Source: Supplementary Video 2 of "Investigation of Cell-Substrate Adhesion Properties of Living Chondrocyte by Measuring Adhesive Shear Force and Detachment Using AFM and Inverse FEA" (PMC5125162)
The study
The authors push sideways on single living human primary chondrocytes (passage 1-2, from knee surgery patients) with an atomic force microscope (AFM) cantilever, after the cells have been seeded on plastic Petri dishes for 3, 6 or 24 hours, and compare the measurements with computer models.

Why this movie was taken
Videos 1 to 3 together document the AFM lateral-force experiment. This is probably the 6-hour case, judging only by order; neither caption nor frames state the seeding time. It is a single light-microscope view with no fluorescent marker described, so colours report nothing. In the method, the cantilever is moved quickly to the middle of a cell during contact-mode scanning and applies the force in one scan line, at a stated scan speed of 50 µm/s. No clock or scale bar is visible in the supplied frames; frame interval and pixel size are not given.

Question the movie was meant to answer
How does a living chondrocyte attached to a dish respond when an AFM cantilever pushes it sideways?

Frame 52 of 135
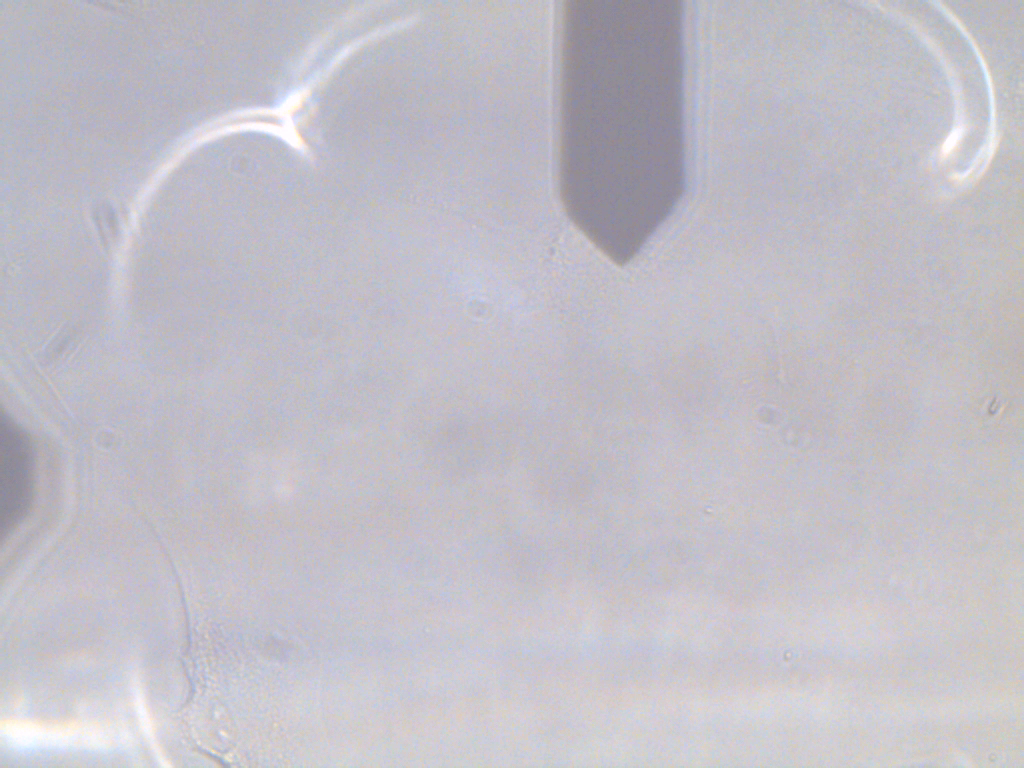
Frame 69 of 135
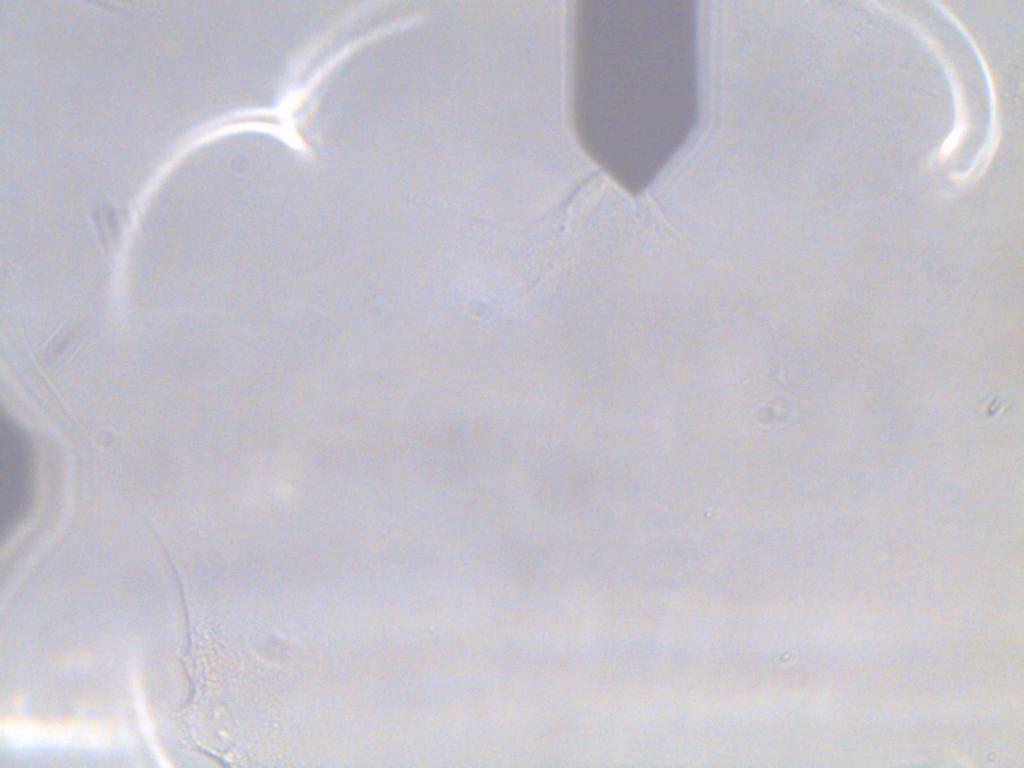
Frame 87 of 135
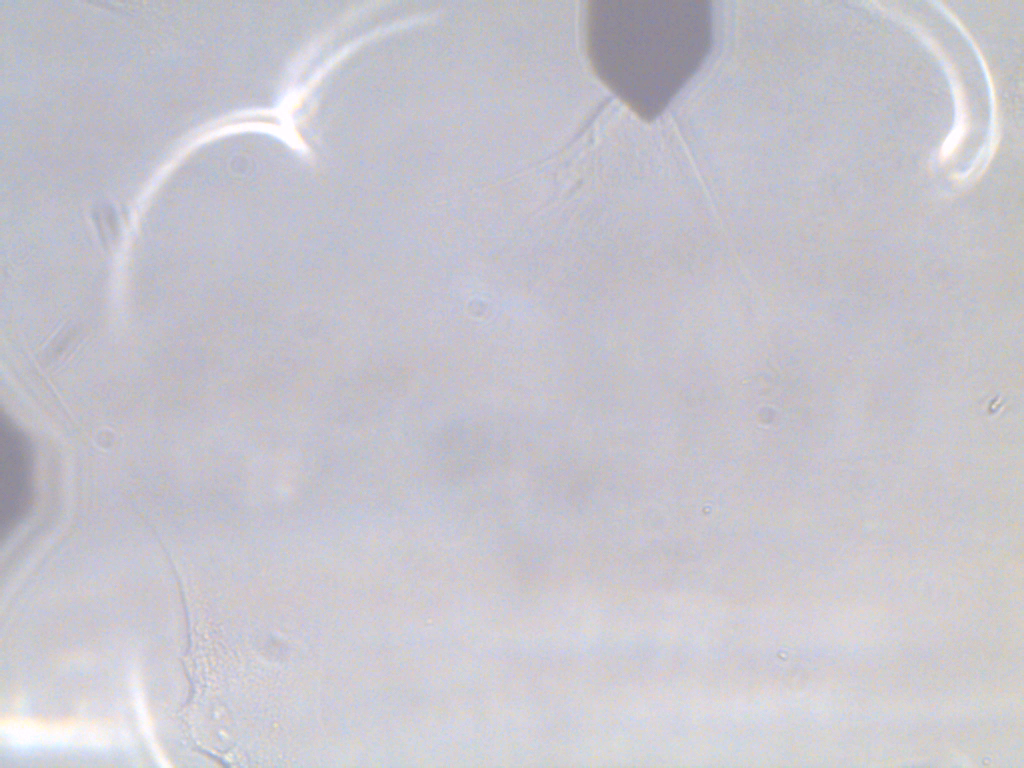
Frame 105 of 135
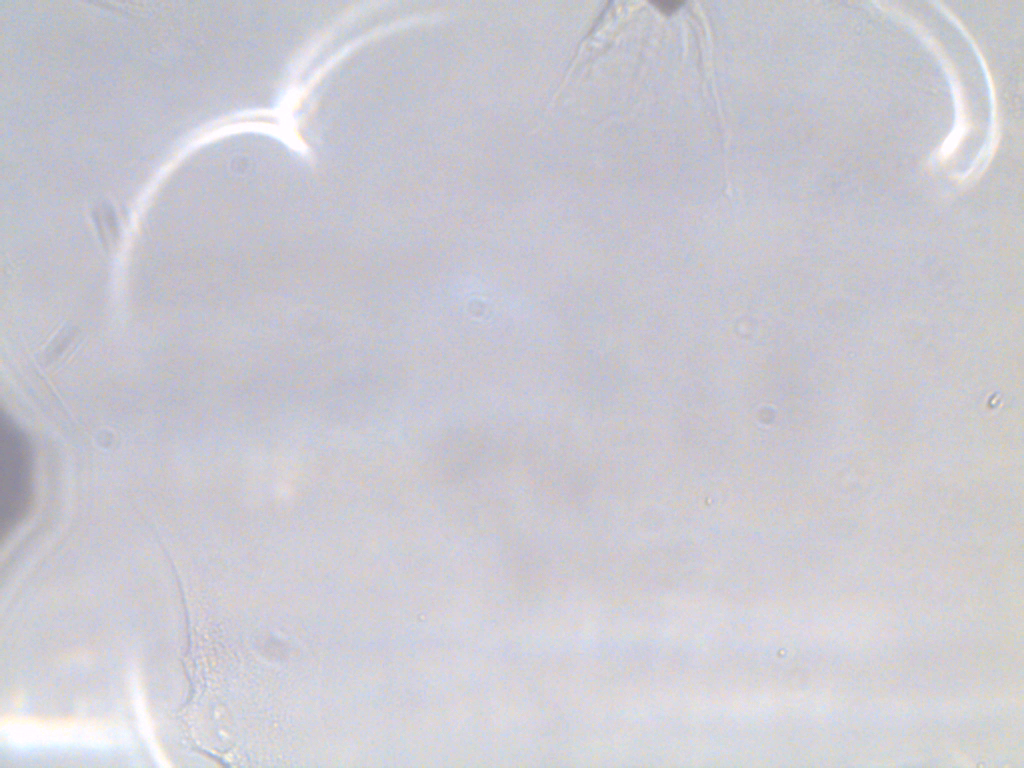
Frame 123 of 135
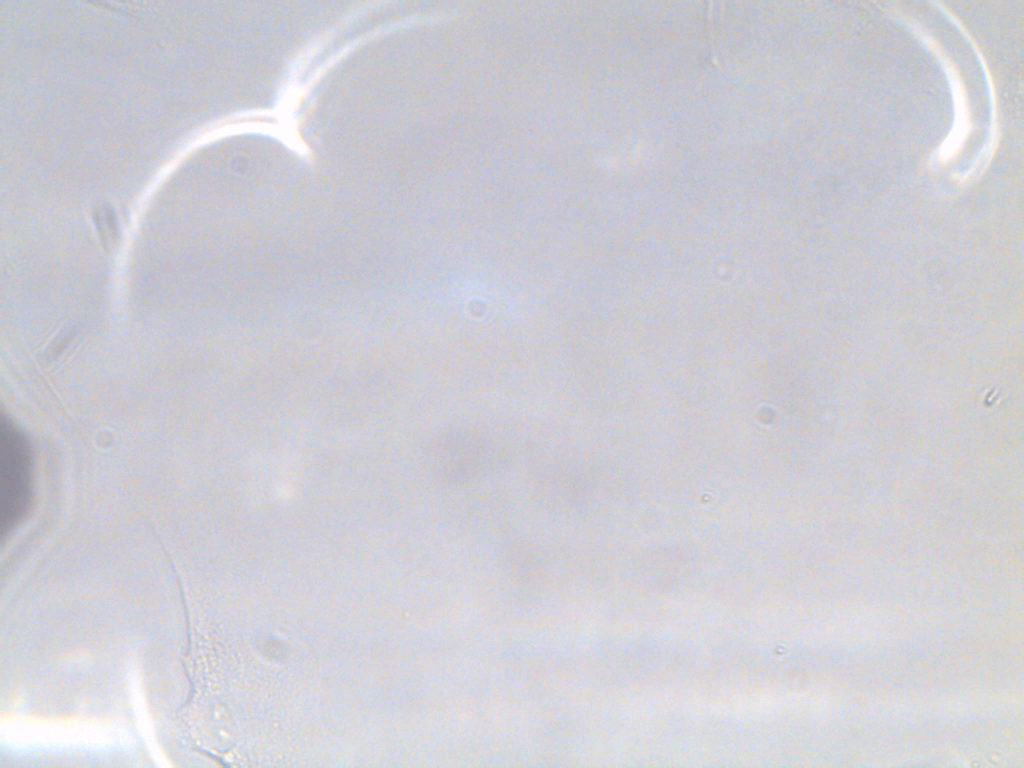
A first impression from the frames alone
The visible half of the cell is loaded in tension behind the tip, so the test resembles hooking and peeling as much as shear pushing. Cell material fans out behind the advancing tip, with folds converging on it and the far margins anchored. A probe pushing only on the near side wall of a cell would leave no stretched sheet behind it. The tip therefore probably indented, snagged or stuck to the cell near its middle, as the method's placement implies, putting the rear in tension while the hidden front is presumably compressed. Adhesions at a peeling edge see concentrated load and can fail one after another at lower total force than in uniform shear (established mechanics). A single force value would then mix cortical stretching, rear peeling and front sliding.

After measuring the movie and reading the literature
Probe drags the cell by its middle
When a tiny probe swept sideways across a flat cartilage cell, part of the cell behind the probe stayed stuck to the dish and was drawn out into taut strands that later let go, whereas the authors' computer model has the probe push the cell's near edge and leaves nothing behind it.

What cannot be said comes first. No force, traction or side view accompanies these movies, and the front of the cell is hidden under the cantilever. The film can show how visible material moves, not how force is shared.

This is the 6 h chondrocyte: the supplement names Video 2 as 6 h, and its left process, granular centre and lower-right edge match Fig S-1. The cell is flat and irregular, with a granular, presumably thicker, middle and wide thin margins.

The cantilever end crosses the lower margin with no visible effect. The granular centre starts to move near frame 52, arms of material appear behind the tip from frame 57, and a folded sheet is plain by frame 91. The lower-right corner stays put until frame 86, when the cantilever end is about 250 px ahead, then disappears from its place in one frame step (score 0.95 to 0.11) while fixed debris beside it remains. Read by eye, the strand then shortens by about 28%; two automatic measures failed to follow it. The left process lets go earlier, so visible attachments fail in sequence.

A trailing fan appears in 3 of 3 experimental movies. In Video 1 an automatic tracker finds the right strand growing from 33 to about 170 px while its far end stays within about 20 px, then shrinking to 75 px. Video 3 supports this only partly. A margin recognised before the stroke and shown unmoved was found in 1 of 3.

The first reader was right that the visible half is under tension (inferred, strongly) and probably right that contact was near the middle, as the text states. But a push on the thick centre of a flat cell leaves the same sheet, so hooking or sticking is not demonstrated. The idea that peeling lowers or mixes the measured force is untested.

The paper already says spread cells are 'peeled off' and points to these videos. What differs is geometry: schematic and models place the tip at the outer near edge, where the edge lifts or slides inward, with nothing behind the tip. The film shows trailing attached material. Whether refitting would change the bond strengths is unknown, and the front is unseen, so the order of front and rear failure cannot be compared.

The nearest outside paper opened hooks neurites and drags them off. What is left is a modest caution about the model, from one cell per seeding time.

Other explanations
1. Tip pushes the near wall of the thick cell body after sliding over thin margin, with no snag. FOR: flat cell with granular centre; margin undisturbed as the tip crosses. AGAINST: nothing decisive. About 0.55.
2. Tip hooks, indents, sticks to or pierces the centre. FOR: folds converge on the tip. AGAINST: no view of the contact. About 0.3. The movie cannot separate 1 from 2; both put trailing material in tension.
3. Outer-edge push on a wide cell, flanks swept back. FOR: left process starts at the side; the anchored right corner is about 100 px off the tip path. AGAINST: that corner (y 308-385) is behind the body (about y 220-330), and folds fill the space directly behind the tip. About 0.12 as sole cause.
4. Drag of an already detached cell. AGAINST: margin fixed until 86; lengthening in Video 1. About 0.02.
5. Optical artefact or drift. AGAINST: fixed debris stays, three movies agree. About 0.01.

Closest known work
PMC13342227 (opened, passages): nearest outside paper. An AFM tip deliberately hooks neurites and drags them sideways until the end detaches. Same: hook-and-drag loading. Different: neurites, not spread cell bodies; no trailing sheet and no comparison with an edge-push model in the passages read.
PMC5125162 (source, opened): same movies; peel-off stated, near-edge contact modelled.
PMC9018134 (opened, passages): lateral detachment of fixed filopodia with a related side-contact force equation; no trailing sheet in the passages read.
PMC5046945 (abstract only): peeling and pre-tension in insect pads.
PMC7175417 (forced peeling of neurons): tried, not available, so a closer match there is not excluded.
Left as new: only the mismatch between the filmed geometry (trailing, late-releasing margin) and the modelled near-edge push.

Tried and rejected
Automatic fibre length in this movie: failed on faint strands, so its recoil is by eye only. Fixed-window anchor test in Videos 1 and 3: did not find a margin visible before the stroke, so the strict anchor claim was narrowed to 1 of 3. Tip speed-up at frames 87-90 as slip on release: brightness rises with it and frames are duplicated, so timing or scanner irregularity is not excluded. Matching frames to Fig 2: no scale, and the curve is only 'typical'. Eight literature searches (checks except 33, and 37 included: 26, 27, 28, 29, 30, 31, 32, 37) found no report of trailing-sheet tension in this assay; open collection only.

